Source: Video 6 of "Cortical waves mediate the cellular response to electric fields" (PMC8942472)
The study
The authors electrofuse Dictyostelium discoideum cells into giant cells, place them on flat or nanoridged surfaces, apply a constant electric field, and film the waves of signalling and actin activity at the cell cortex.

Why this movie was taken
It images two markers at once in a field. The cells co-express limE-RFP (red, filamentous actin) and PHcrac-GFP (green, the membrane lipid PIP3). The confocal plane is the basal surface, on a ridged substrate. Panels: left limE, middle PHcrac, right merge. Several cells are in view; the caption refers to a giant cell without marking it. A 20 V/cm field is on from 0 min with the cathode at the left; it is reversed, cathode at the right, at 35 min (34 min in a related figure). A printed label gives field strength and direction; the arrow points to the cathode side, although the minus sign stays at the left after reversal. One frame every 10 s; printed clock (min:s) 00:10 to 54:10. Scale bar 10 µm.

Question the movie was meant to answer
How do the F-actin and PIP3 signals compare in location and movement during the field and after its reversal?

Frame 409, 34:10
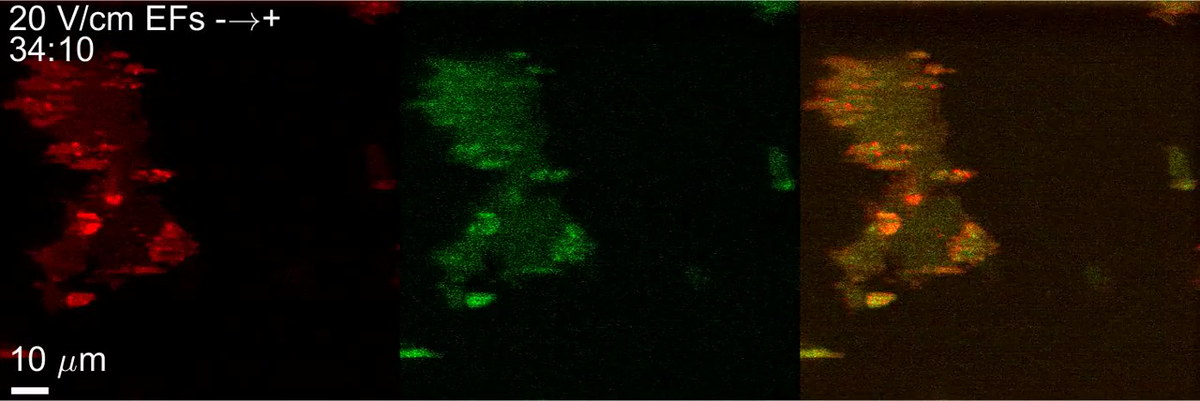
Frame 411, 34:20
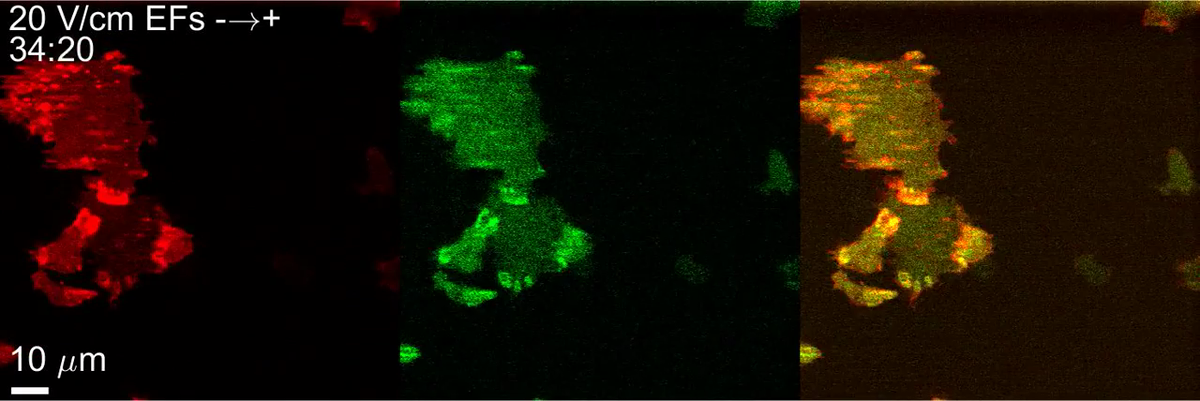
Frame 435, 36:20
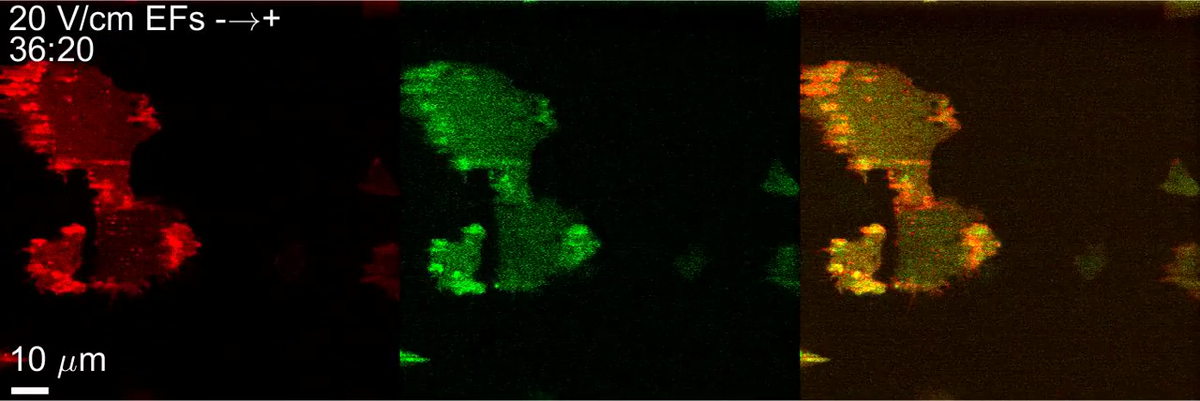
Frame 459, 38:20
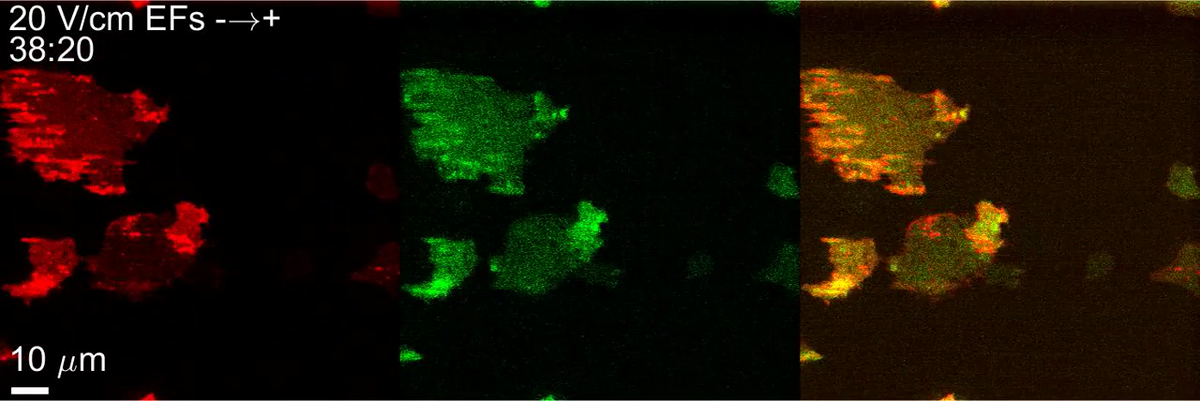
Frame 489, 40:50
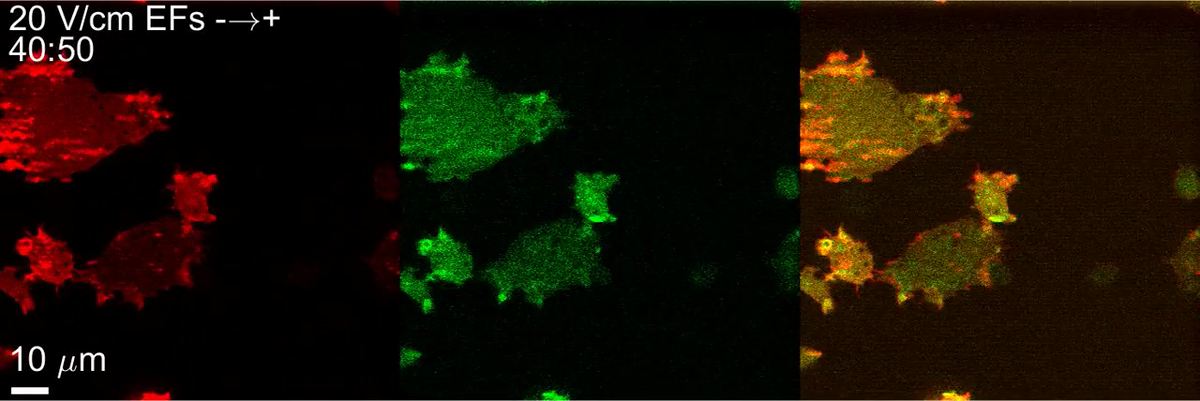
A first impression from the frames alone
The old front revives against the new field as the giant cell's contact with its neighbour breaks. Seen: 2 to 4 min after the label reverses, ridge-aligned F-actin and PIP3 streaks refill the lower part of the old front, and that margin advances toward the new anode. In the same interval the neck to the neighbour thins, parts soon after 37:00 and is drawn into the giant as a lower lobe, next to the refilling region. Inference: the revival may be more than front memory. Loss of contact could release tension, return membrane and cortex, or relieve a local inhibitor, and so lower the firing threshold on that side. Refilling seems to begin slightly before full parting, so thinning of the neck would have to be enough, or the two events are only coincident.

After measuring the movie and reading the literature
Old front stays active; broken contact probably coincidental
After the electric field is reversed, the giant amoeba's old leading side stays active for several minutes, and its lower part brightens around the time a contact with a neighbour parts, but in this one event the brightening and the edge advance began before the parting, so a causal link is not supported.

The key test, breaking or keeping the contact under constant field, cannot be run: there is one parting event in one cell. Cause is therefore untested.

Seen: after reversal the lower part of the giant's old front fills with ridge-aligned limE and PIP3 streaks (limE area 0.24 at 35.5 min to 0.69 at 38.3), and its contact with a dimmer neighbour parts between 37.0 and 37.8 min. The rise survives three thresholds.

'Revives' is too strong. The upper old front was full throughout (0.52-0.61) and the lower never emptied. About half of the margin's advance (42 to 21 px) came at 34.7-36.2 min, before parting, and PIP3 rose from 0.26 to 0.42 while contact width held at 34-39 px. During parting PIP3 was almost flat. The low starting value is partly suspect: at frame 411 both channels jump 1.5-fold and the scene changes as much as in 75-100 s.

Of five large left-front limE rises in this cell, one accompanies the parting. Two of the other four are larger, at 17.0 min with the cells separate and at 33.7 min with contact intact. A random event would have a left-front peak within the next minute 10% of the time, or a peak in any quadrant 28%. Against my reading, the lower-left rise is near the largest of its own quadrant (0.8% of 3-min limE windows reach it), and the limE step at parting is matched in only 4-10% of windows.

Other movies give one clean comparison. In Video 9 the lower old front rises from 0.36 to 0.62 between 32.5 and 35.3 min, about 5 min after reversal. The contact that giant loses is on the opposite, upper side, and that half quiets. Video 10 first seemed to agree, but its flare appears in one step with a plane change, so I withdrew it. Video 12 appears to be the Video 9 cell. So 1 of 1, not a general rule.

The paper reports the main biology: new fronts start within 3 min, old-front inhibition takes 9-12 min, and old fronts turn later. Its figure of this cell crops out the neighbours, and contact is not discussed. Electrical memory of about 4 min is known in single cells. Tension inhibits actin assembly in neutrophils, which makes the idea plausible but not supported here.

I hold slow old-front shut-down with coincident parting at about 75%, and contact loss as a cause at about 6%. Only the coincidence is left as new, and it is weak.

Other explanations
(a) Contact loss, tension release or loss of a local inhibitor lowers the firing threshold (about 6%; mechanism untested). For: timing and nearness of the steepest limE rise; it is rare for that quadrant. Against: PIP3, limE and margin advance start 1-2 min earlier; flat PIP3 during parting; lower-right region beside the lobe stays at 0.1-0.2; upper half falls afterwards; in Video 9 the half beside the lost contact quiets.
(b) Reverse causality: cell advance to the left tears the contact (compatible with the best explanation; about 20%). For: the margin advances 34.7-36.2 min, before parting. No force measurement.
(c) Focus or acquisition change at frame 411 makes the rise look larger (about 15% as a large part of it). For: drop 0.38 to 0.22 at the step; a similar plane change near reversal in Video 10. Against: the rise from 0.24 to 0.69 occurs under steady brightness afterwards.
(d) Lobe material entering the measured area: small; measured rows end above the lobe.

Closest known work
Nearest: PMC8942472 (source; passages and figures opened): same cells, old fronts keep firing for minutes after reversal. Left as new: only the unproved coincidence with a parting contact.
PMC7500600 (passages opened): single Dictyostelium, F-actin needs about 4.3 min to shift after reversal; no contact test.
PMC4900667 (passages opened): in neutrophils membrane tension is a long-range inhibitor of actin assembly; makes the idea plausible, different cell, no contact break.
PMC7213982 (opening passages read): contact following in Dictyostelium; no field reversal in what was read.
PMC4398973 (abstract opening only): haemocyte collision and repulsion; different system.

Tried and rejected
Video 10 as support: first counted (lower-left 0.13 to 0.65), then withdrawn, because edge ruffles are replaced by ring waves in one step between 30:50 and 31:00, as a plane change would do. Cytoplasmic bridge: unlikely, body limE differs about twofold with a sharp boundary. Absolute brightness across 34:20: not used. Video 12 as an independent cell: rejected. Video 9 also brightens near 30:10, so only its 32.5-35.3 min rise is used. The claim that this flare is in no way special was tested and narrowed: ordinary for the cell, near the top for its own quadrant.

